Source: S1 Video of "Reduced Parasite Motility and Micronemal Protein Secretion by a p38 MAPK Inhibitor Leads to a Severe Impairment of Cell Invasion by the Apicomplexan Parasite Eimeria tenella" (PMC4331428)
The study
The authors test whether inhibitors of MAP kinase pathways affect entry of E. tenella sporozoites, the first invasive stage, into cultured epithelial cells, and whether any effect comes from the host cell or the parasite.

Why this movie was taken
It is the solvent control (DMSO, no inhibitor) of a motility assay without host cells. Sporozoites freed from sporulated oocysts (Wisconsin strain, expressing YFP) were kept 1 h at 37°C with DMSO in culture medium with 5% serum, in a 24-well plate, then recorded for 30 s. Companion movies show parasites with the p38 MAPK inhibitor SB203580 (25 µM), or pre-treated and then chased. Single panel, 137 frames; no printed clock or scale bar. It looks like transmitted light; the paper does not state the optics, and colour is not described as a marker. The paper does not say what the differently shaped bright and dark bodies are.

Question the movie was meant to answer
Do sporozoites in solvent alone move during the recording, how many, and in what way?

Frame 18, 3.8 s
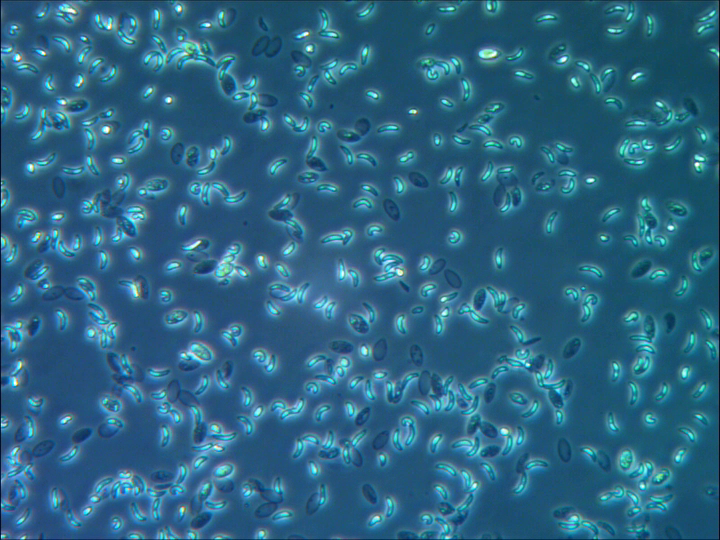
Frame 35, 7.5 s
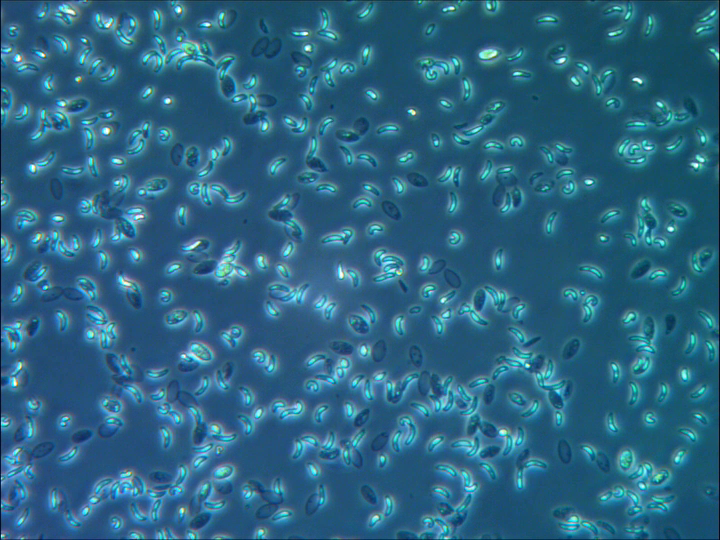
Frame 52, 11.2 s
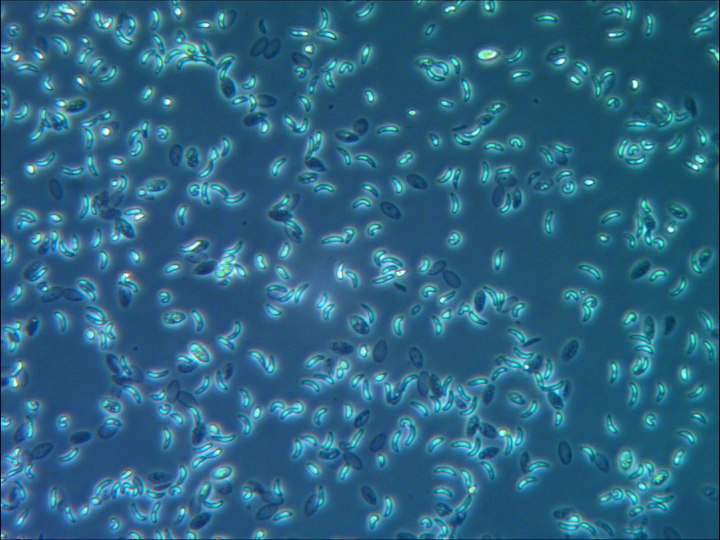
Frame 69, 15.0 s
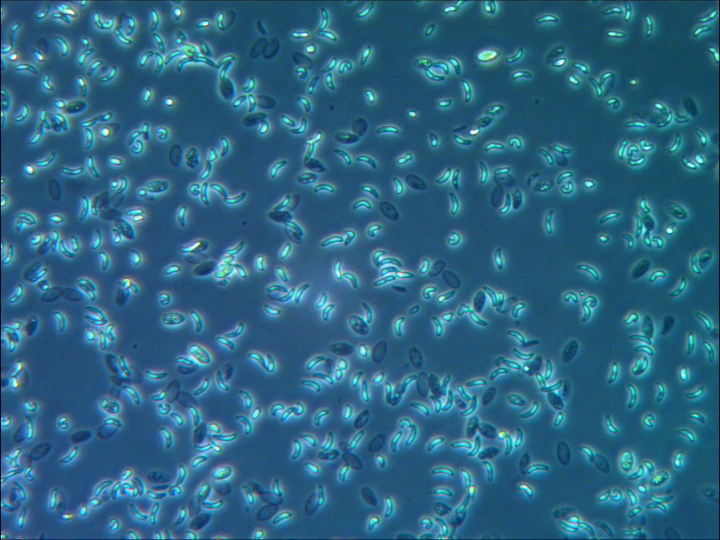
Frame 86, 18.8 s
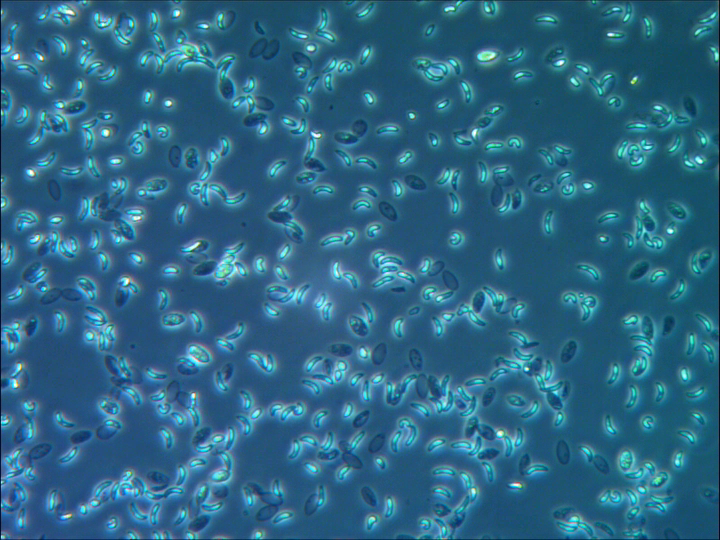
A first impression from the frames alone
Slow bending, long hold and snap-like opening. Sporozoites that can be followed bend over about 3 to 5 s, may hold a hook for up to about 20 s, then open in one or a few frames (0.2 to 0.5 s) while close neighbours stay still. Two cells go from crescent to hook and back. One well-separated near-ring left of centre opens only partly at first and looks fuller about a second later, as if a fast release were followed by slower relaxation. A microtubule-braced pellicle loaded by the actin-myosin motor and freed when a contact fails would behave this way, but the mechanism is inferred. Active straightening, or a two-state (bistable) pellicle, is also possible. The background describes no such cycle.

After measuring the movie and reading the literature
Chicken parasites curl slowly, then spring open
Some crescent-shaped Eimeria tenella sporozoites lying in a dish without host cells curl into hooks over two to nine seconds, may stay curled for many seconds, and then open in under about 0.7 seconds.

What is missing comes first. No cytoskeletal drug was used, contacts are invisible, and the film is too slow to resolve the opening, so the mechanism is untested. Some measurements also went against the first reader: the near-ring cell has no slow second phase, bending spans 2.0 to 9.3 s, one cell in S2 curled in about a second, and two S1 hooks loosened slowly.

The core observation holds. Eimeria tenella sporozoites are crescents that glide on surfaces. In this solvent control a minority are curled into hooks. Thirteen S1 hooks were followed frame by frame as they opened, and a change search added two. All 28 openings that I timed, in four films, took one to three frames, at most 0.66 s; all six timed bendings took at least 2.0 s. Because the openings were picked for being sudden, I made two fairer checks. Of twelve hooks picked in the first frame, six snapped open, none opened slowly into a crescent, and six did not open. Played backwards, S1 and S3 should show fast curling as sudden opening; I saw no clear in-plane case among 84 ranked events in each film, whereas the known openings reappeared in reverse. Two S1 cells made a full cycle, and two S3 cells opened twice.

Neighbours stayed still and no frames repeat, so this is not an editing or stage fault. Rolling cannot bring the ends of a rigid crescent together.

The behaviour is common in the second DMSO film, at least 16 openings, and rare with SB203580 (3) or after it was chased (1 or 2). With one field each, that is a hint only.

The most likely reading is an attached, unproductive form of gliding: the motor bends a held cell and it springs back when a contact fails. Active fast straightening remains possible. A two-state shell is less likely, since bending is gradual.

The paper counts motile cells, and neither its text nor Figs 3-5 describe this. The nearest paper that I opened shows malaria sporozoites whose rear fails to detach, so that they briefly straighten; others describe waving and patch gliding. The uneven timing of curling and opening in Eimeria is what I could not find, though older flexing accounts, known to me only from memory, may include it. Faster filming of single cells with actin and microtubule drugs would decide the cause.

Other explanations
1. Active fast straightening (about 22%). Not excluded by any test here. Against: the end state is the resting crescent, with no overshoot noticed.
2. Two-state (bistable) pellicle (about 10%). For: long hold, sudden switch. Against: 6 of 6 timed bendings pass gradually through intermediate shapes.
3. Dying or damaged cells (about 5%). Could apply to hooks that never opened (6 of 12); cycling cells argue against it for those.
4. Rolling or tilting of a rigid crescent (about 2%). Rolling cannot bring the two ends together; tilting cells do occur but show as bright spots. The S2 cell and 64,418 involve tilting and were set aside.
5. Codec, duplicate-frame or stage fault (<1%): neighbours stay still and opening times are scattered.

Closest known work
Nearest: PMC5438254 (opened). In gliding Plasmodium sporozoites carrying a tagged LIMP protein, the rear end fails to detach while the front moves on, so the body transiently loses curvature; under 22% of wild-type and 62% of tagged cells did this in 100 s. Same: a curved zoite deformed by its own movement against a contact. Differs: cells straighten instead of curling.
PMC8557484 (opened): attached waving, and patch gliding over one adhesion. Same: attached, non-progressive motion. Differs: no hook, hold or snap timing in passages read.
PMC4286792 (opened): cites stick-and-slip in Plasmodium sporozoites and the spiral microtubules of Eimeria acervulina. No curling cycle in passages read.
PMC5480980 (opened): rhythmic bending, about 0.2 beats/s, in a blastogregarine. Different stage and rhythm.
PMC12583564 (opened): spring-like surface protein; curvature changes in gels. PMC12884444 and PMC3323635, opened: no match in passages read.
Memory only: older accounts of coccidian sporozoites flexing, pivoting and gliding; a Toxoplasma paper on a spring-like force (not found).
What is left as new: the timing asymmetry (slow curl, hold, fast opening) in Eimeria tenella.

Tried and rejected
Halo-based length tracking: merged neighbours, unused. First snap detector: 7 of 13 known openings, replaced. Shared trigger: two openings at f136, but one such coincidence is expected among 13 events. Slow second relaxation: not found. The earlier idea that recovery of the cycle lags recovery of motility after the inhibitor is dropped: one field, 1-2 events. Blanket claim that no cell curls fast is dropped because of the S2 cell. Three Eimeria motility searches gave no kinetics paper.

